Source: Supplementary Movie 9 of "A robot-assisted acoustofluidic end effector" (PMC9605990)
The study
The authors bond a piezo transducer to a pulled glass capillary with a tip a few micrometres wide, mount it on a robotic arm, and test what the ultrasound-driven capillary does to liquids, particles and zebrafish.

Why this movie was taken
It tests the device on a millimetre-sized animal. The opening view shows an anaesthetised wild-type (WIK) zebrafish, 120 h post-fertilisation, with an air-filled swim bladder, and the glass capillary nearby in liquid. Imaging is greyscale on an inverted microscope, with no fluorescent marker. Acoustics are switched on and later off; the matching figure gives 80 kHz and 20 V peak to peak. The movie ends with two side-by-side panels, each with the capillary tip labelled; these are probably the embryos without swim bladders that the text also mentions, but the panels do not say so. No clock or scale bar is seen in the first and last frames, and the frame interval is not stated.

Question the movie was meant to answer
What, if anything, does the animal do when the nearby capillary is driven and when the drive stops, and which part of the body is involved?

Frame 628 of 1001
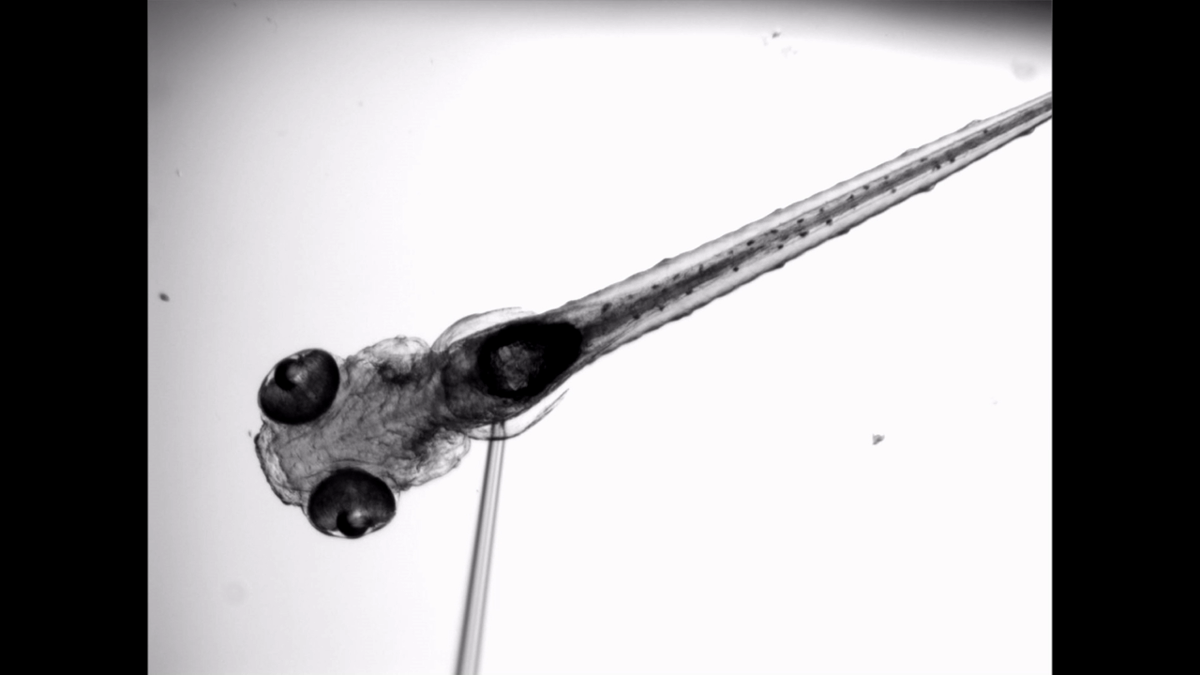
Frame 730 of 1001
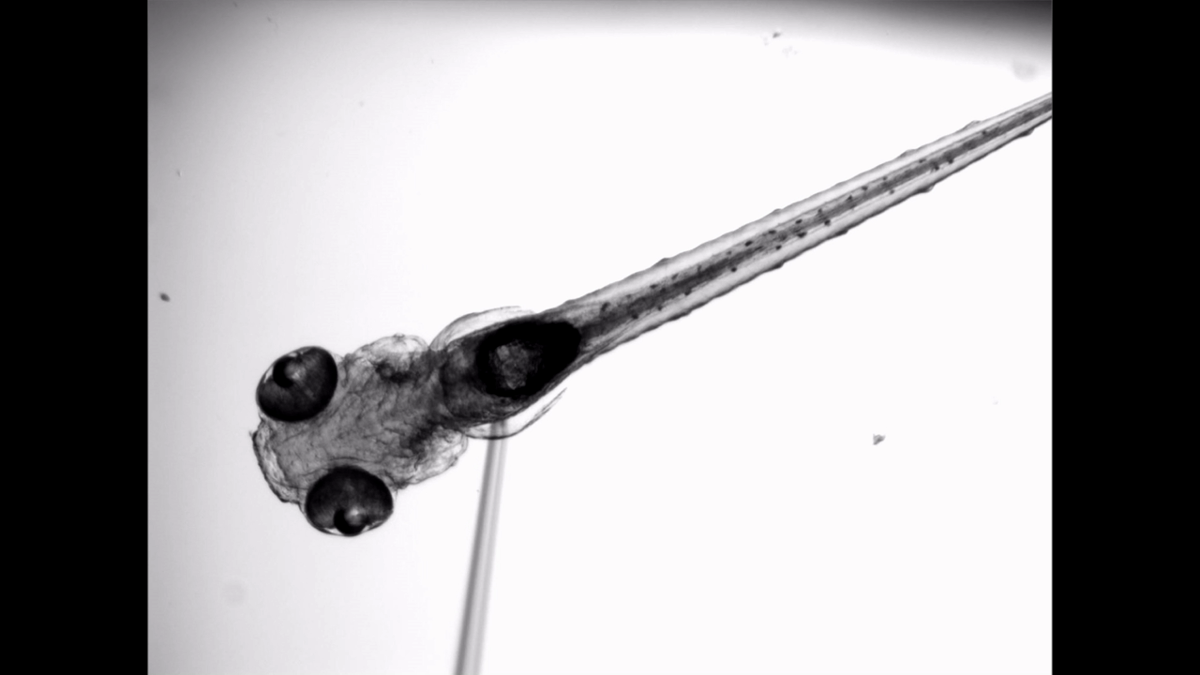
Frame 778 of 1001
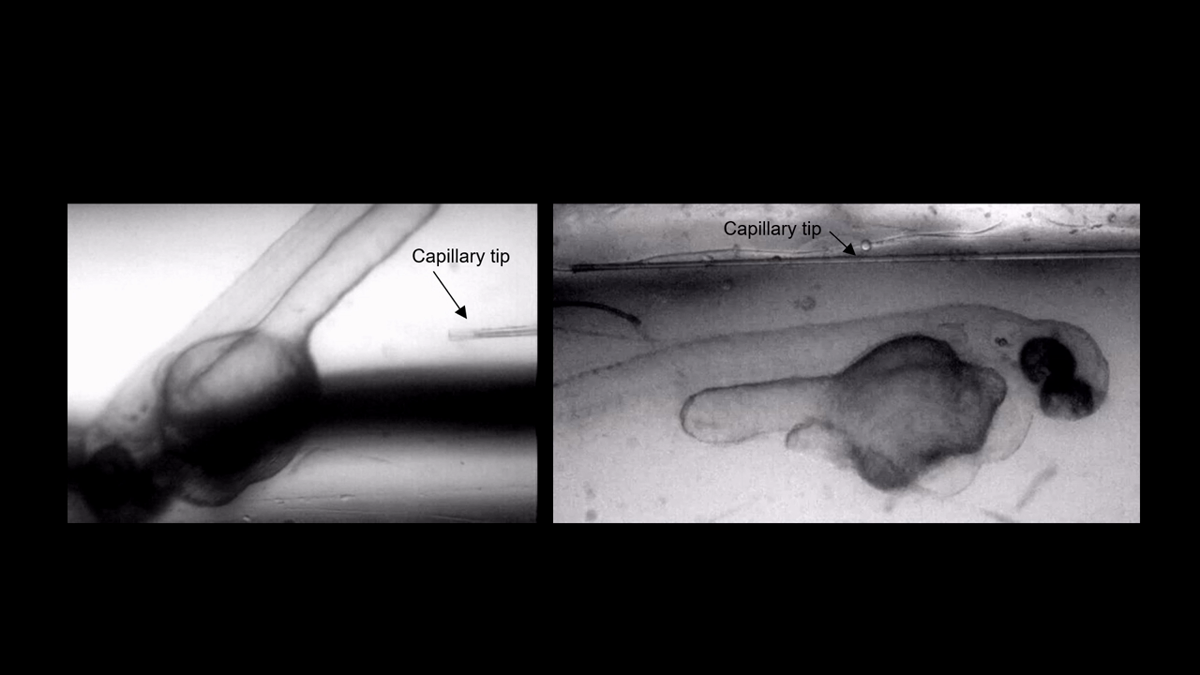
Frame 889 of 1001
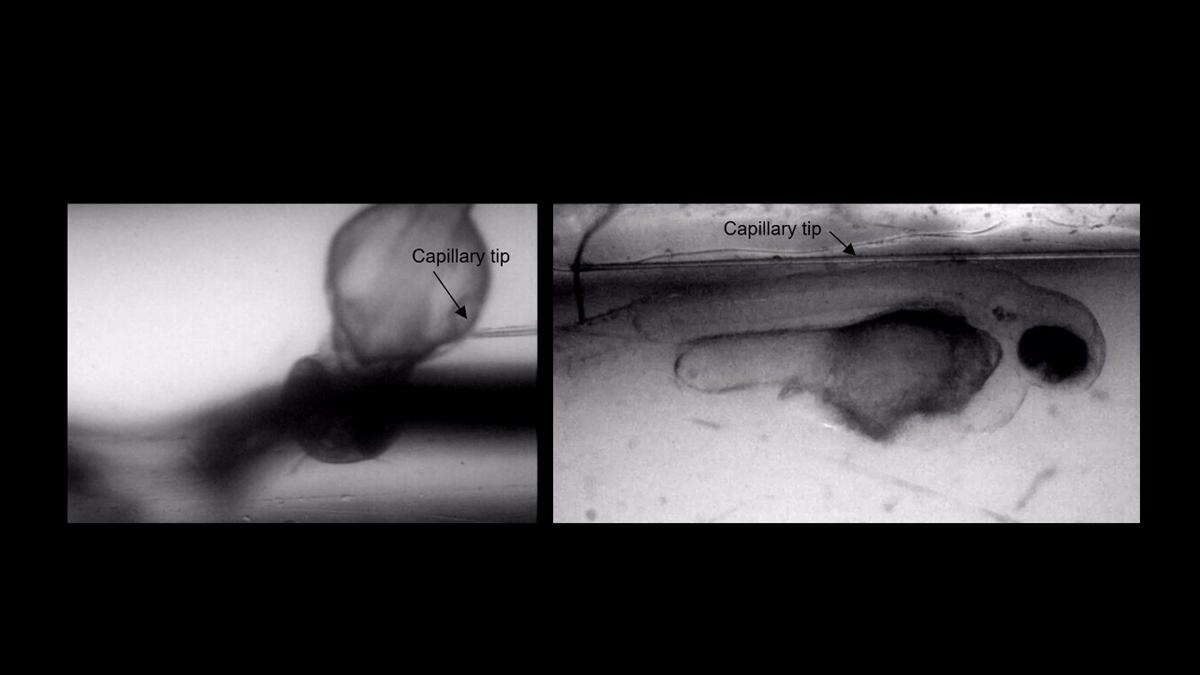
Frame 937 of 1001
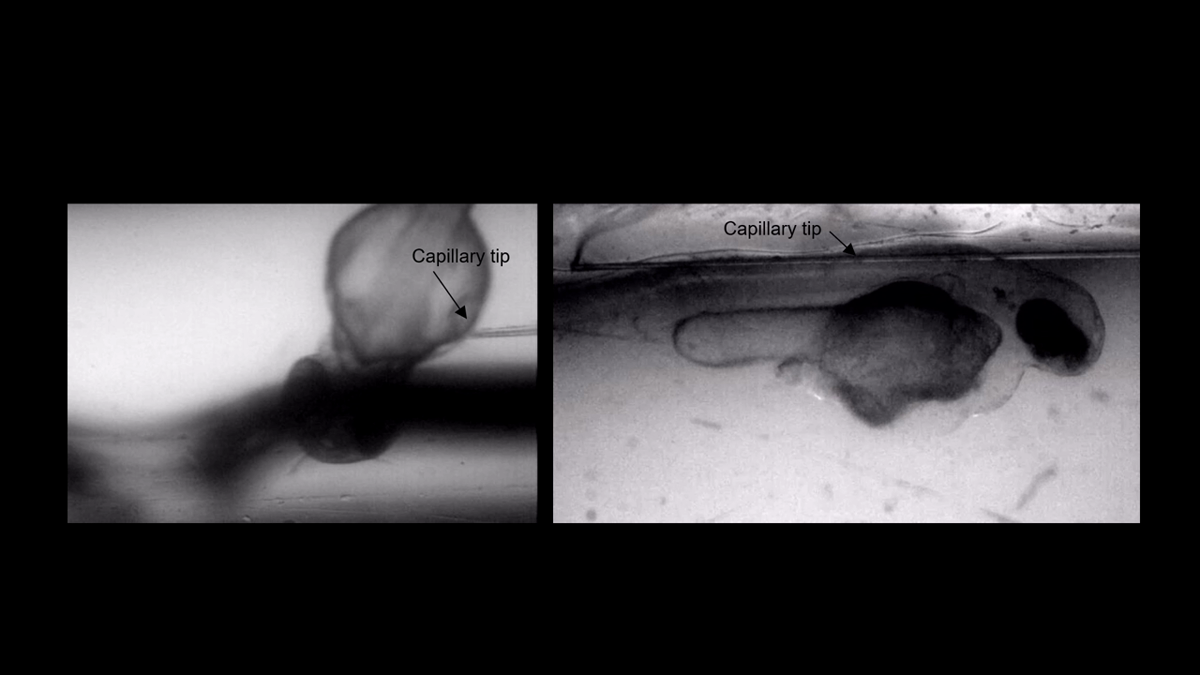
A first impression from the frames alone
An embryo without visible bladder gas slides tail-first at roughly steady speed, along its body axis more than toward the tip. Frames: in the sampled images the yolk advances at a roughly similar rate from 778 to 837, along a line close to the original head-to-tail axis and not aimed straight at the tip, and the body turns in the plane. The larva with gas instead sped up steeply near the glass. Inference: the different speed-distance pattern suggests a different cause, such as a current, drag from the arm or stage, or tail contact out of view, with no need for tip-centred radiation force. If so, this approach does not contradict bladder-based trapping.

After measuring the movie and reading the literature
One bladderless embryo glides steadily to the tip
In one clip, a zebrafish embryo with no visible gas drifts at nearly constant speed until its yolk meets the glass tip, whereas the one larva with a gas-filled bladder speeds up about fourteen-fold near the glass; why they differ was not tested.

The deciding tests cannot be run here. The clip has no drive-off period, drive label, clock, scale or tracer beads, and the embryo is already moving when it starts. It cannot show that sound caused the motion, let alone by which force.

What can be seen is the shape of the motion. In the left panel an embryo with yolk and no visible bladder gas moves towards the capillary. Its ear region travels at 2.8 pixels per frame at first, 3.3 midway and 4.2 as the yolk meets the glass. The yolk's leading edge stays between 2.3 and 3.4 while its gap to the tip falls from 135 to 10 pixels. The fitted power of distance is -0.3. For the one gas-bearing larva it is -2.8, with a fourteen-fold rise like that in the published inset. The method therefore detects steep acceleration when it exists. The clips have different, unknown time bases, so only shapes are compared.

This holds in 1 of 2 bladderless embryos. The second moves in jerks, nearly stops, and two of its four tracked features then reach about three times their starting speed, by which time its back appears to touch the shaft. Its distance dependence cannot be determined.

The first reader's account of direction is not confirmed. The embryo heads about 25 degrees above horizontal, between the tip (+4 falling to -23 degrees) and the body axis (43 to 56 degrees). The larva's bladder also travels up to 53 degrees off the tip, so off-tip heading separates nothing. The tail end does lead, and the yolk does end on the tip, slowing before the panel is frozen.

Stage motion is unlikely because floor marks and tip are still. Three faint specks move in different directions, which speaks against one uniform current, but they are few and may be in the embryo's wake. Drag from capillary-driven flow is my favoured cause at about 40%. Motion unrelated to the drive (27%) and radiation force on tissue (22%) stay open. The animals also differ in age, posture and setup, so gas is not isolated as the reason.

The paper already states that bladderless embryos are attracted, without plotting them. Streaming drag moving fish is known. What is left is one measured curve from one embryo, and a caution: the published steep law comes from a gas-bearing larva and has not been shown for animals without gas.

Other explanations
1. Drift, residual or handling flow unrelated to the drive, about 27%. For: already moving in the first frame, steady, off the tip. Against: specks do not share a direction; ends at the tip; the authors say attracted.
2. Radiation force on solid tissue (the paper's account), flattened by body size and wall friction, about 22%. For: approach and contact; slight speed-up at contact; the second embryo's late rise. Against: leading edge does not gain speed as the gap falls from 108 to 10 px.
3. Tail pulled or caught out of view, about 8%. For: tail end leads and leaves the frame. Against: nothing direct.
4. Stage motion or uneven playback, about 3%. Against: static marks and tip, no held frames; an uneven capture rate cannot be excluded.
The two animals also differ in age, size, posture and setup, so gas is not the only possible reason for the different curves. The dark band the head passes is static (0.3 px or less); rubbing on it is possible.

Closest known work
Nearest: PMC9605990 (source, opened). Same: it reports attraction of bladderless embryos. Differs: no speed-distance data for them. What is left as new is one measured curve.
PMC7892888 (opened): anaesthetised 5 dpf larvae rotated by streaming drag. Same: streaming can move millimetre fish. Differs: surface-wave chip, rotation, no tip, no bladder comparison.
PMC6068837 (opened): oscillating micropipette traps beads by a vortex 'with an obvious acceleration'. Differs: beads, and they accelerate, which counts against streaming always giving a flat curve.
PMC5118718 (opened): 60 MHz beam moves a zebrafish egg; no speed law.
PMC4559763, PMC8956268 (search listing only, not opened): levitated embryos; microbubbles moved in embryos.
In 7 searches I found no paper comparing speed laws with and without bladder gas.

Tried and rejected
- My earlier reading that the second embryo also lacks a steep rise: withdrawn; after dropping held frames it is inconclusive.
- Off-tip heading as a difference between the animals: rejected, the larva is off-tip too.
- Optical-flow points on tail and smooth yolk edge, and junction and right-yolk templates: slip or lock onto the label.
- First larva run picked the dark border; corrected in a check.
- Apparent tip motion late in the clip: yolk covering the tracked window.
- Dark band as a moving meniscus: the band is static.
- Flow tracers: three faint specks, suggestive only.

